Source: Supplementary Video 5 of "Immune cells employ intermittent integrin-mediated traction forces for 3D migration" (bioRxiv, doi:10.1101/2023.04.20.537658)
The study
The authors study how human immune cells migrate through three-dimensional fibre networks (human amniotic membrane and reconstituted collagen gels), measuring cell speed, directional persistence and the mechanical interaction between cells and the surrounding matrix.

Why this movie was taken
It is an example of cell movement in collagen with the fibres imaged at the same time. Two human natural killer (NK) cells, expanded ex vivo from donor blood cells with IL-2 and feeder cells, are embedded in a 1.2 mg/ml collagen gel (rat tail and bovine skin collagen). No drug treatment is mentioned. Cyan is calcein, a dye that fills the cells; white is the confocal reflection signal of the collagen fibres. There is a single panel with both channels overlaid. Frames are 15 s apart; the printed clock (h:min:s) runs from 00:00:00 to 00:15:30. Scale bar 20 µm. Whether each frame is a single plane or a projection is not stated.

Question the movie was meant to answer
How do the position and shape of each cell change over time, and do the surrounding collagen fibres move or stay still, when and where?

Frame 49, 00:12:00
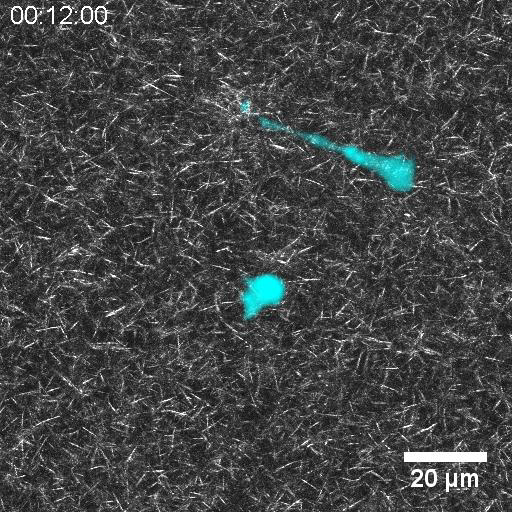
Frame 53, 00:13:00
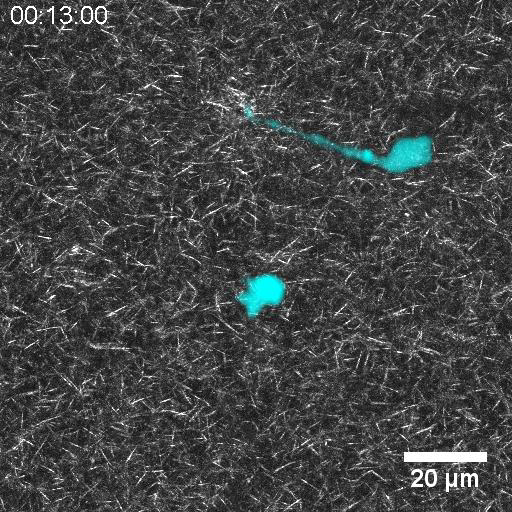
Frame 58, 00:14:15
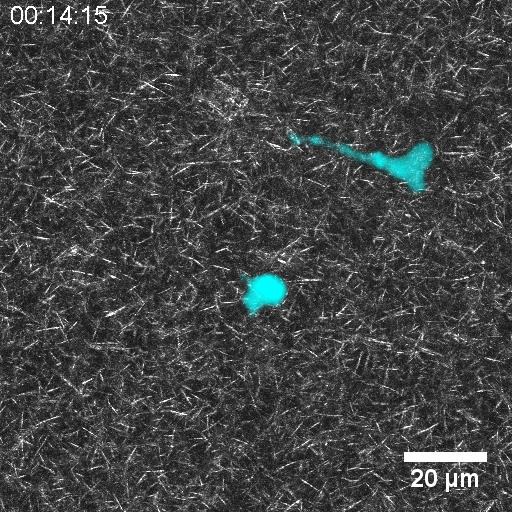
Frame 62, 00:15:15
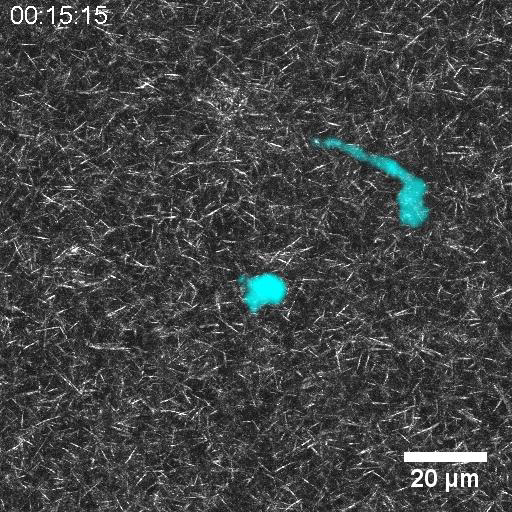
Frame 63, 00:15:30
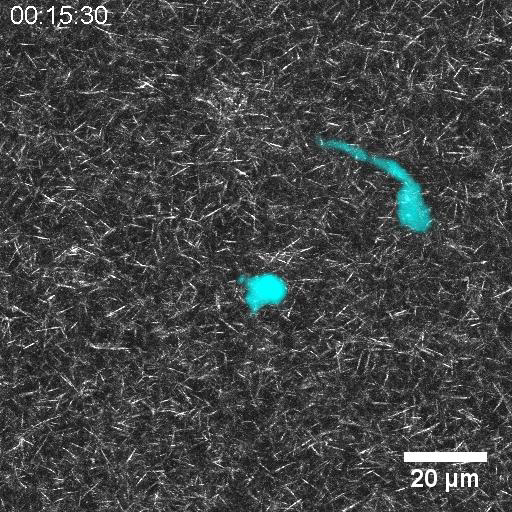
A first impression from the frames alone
A bright collagen-like reflection travels with the freed tail tip, so the rear may have torn out fibre material instead of letting go. Seen: from about frame 57 a bright reflection spot or short fibre sits at the tail tip in nearly every frame shown to the end, while the tip moves by roughly 10 µm. My note 14 treated it as a possible one-step coincidence, but its repeated presence makes that less likely. Inference: if it is collagen, the weak link at release was in the network or a fibre end, and the cell-fibre bond survived. That would argue against both options in note 12 (adhesion failure or slipping out of a pore) and would fit the diffuse patch left at the old anchor. Alternatives are a refractile part of the tail itself, or different fibres crossed in turn.

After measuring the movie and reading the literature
Bright speck rides on freed immune-cell tail tip
When one natural killer cell freed its stuck tail from a collagen gel, a speck about one micrometre wide that reflects light as brightly as collagen travelled about 10 micrometres with the tail tip, but the movie cannot show whether the speck is torn-off collagen or part of the cell.

A natural killer cell in a collagen gel stayed tethered by a long thin tail, drew collagen towards its anchor and came free at about 13 minutes. The first reader noticed a bright reflection near the freed tip and proposed torn-out collagen. The deciding tests, a collagen label, z-stacks and further releases, cannot be run on this movie, so what the speck is stays untested.

What is seen, in one release of one cell, is a speck about 1 µm wide that keeps a nearly constant distance from the calcein-defined tip while moving about 10 µm. It is clear in six of eight frames from 56 to 63 and weak in 58 and 61. Nothing comparable appears farther along the tail. Cell-free copies of the path reach its strength in 0.2% to 1.9% of cases with most window choices, but in 6.6% with one. Fibres elsewhere keep about 90% of their signal between frames; places the speck visited keep about 35%. Against this, frames 55, 57, 58 and 61 do not clearly exceed the same place at other times, so a stationary fibre may account for some of them. Compression can make a sharp dye spot look white; simulating the recovered setting, dye spots do not reproduce the red signal and reflective ones do, assuming an additive overlay.

At release the dye leaves the anchor within one frame and nearby network springs back at least 1.4 µm while distant collagen is still. That release is in the paper, read as a uropod pulled from a narrow pore. The speck is not mentioned in the passages, supplement search or Figures 2, 4 and 6 that I checked.

Collagen is plausible: the tip had just pulled on compacted fibres, and the rear of the cell in Video 4, the only comparable movie, lacks a lasting speck. But the speck is compact when frames are aligned, lies within the dye-filled tip, could not be traced to the anchor before release, and the anchor's mean reflection hardly changes. I give collagen 37%, a cell-borne reflector 40%, crossed fibres 15%, compression 5%, a dragged fibre 3%.

The mechanical conclusion is weaker still: a carried fragment need not have borne load, so bond failure and pore escape are not excluded. Searches of open titles and abstracts found no report of leukocytes carrying off collagen. The nearest opened review describes receptor-rich uropods but, in the passages read, no carried matrix.

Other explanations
1. Refractile cell structure at the tip, about 40%. For: compact, inside the calcein outline, constant offset; endo-lysosomes gather at the T-cell uropod according to one abstract (not opened). Against: nothing similar along the tail or on average at the Video 4 rear. Reflection at the anchored bead before release is variable and inseparable from nearby collagen.
2. Different stationary fibres crossed in turn, about 15%. For: dense gel; four of nine frames (55, 57, 58, 61) do not clearly exceed the same place at other times; one null gave 0.066. Against: place persistence 0.35 versus 0.9 for fibres; constant offset in frames 56-63; fixed-offset null 0.002.
3. Compression or overlay bleed from a calcein punctum, about 5%. For: sharp cyan detail does leak into red in this codec. Against: it leaks too little. Additive overlay is assumed.
4. A still-connected fibre dragged along, about 3%. Against: about 10 µm of travel while nearby network recoils the other way.
RELEASE MODE: bond failure, slipping out of a pore and local fibre failure all stay open; recoil follows from any of them.

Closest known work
Nearest opened: the source preprint 10.1101/2023.04.20.537658 - same release, read as a uropod pulled from a pore; what is left as new is only the reflective speck moving with the tip. Next opened (passages): PMC2276041, review of T-cell migration in 3D collagen; adhesion receptors concentrate at the uropod and matrix interactions are rapid and reversible; no carried matrix in the passages read. Abstracts only, not opened: PMC4643399 (3D adhesion dynamics and retraction in collagen gels), PMC6863396 (rear retraction in 3D matrix), PMC5674152 (migrasomes: cell pieces left on matrix, the reverse case), PMC13503823 (endo-lysosomes at T-cell uropod, supports the main rival). From memory, unverified: tumour cells in collagen lattices reported to reorganise fibres and shed integrins; search 38 did not return that work.

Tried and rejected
Earlier statement of a 14 µm path from frame 55 withdrawn: its frame-55 point may be a stationary fibre. Reader-centred large-window test not significant (0.066). Automatic tip finding jumps before release (frames 48-54), so the speck could not be traced back into the anchor. First recoil script failed, repeated in a check, where -8 px is the search limit. A patch at the old site in Video 8 may be a background-subtraction ghost and was not used.

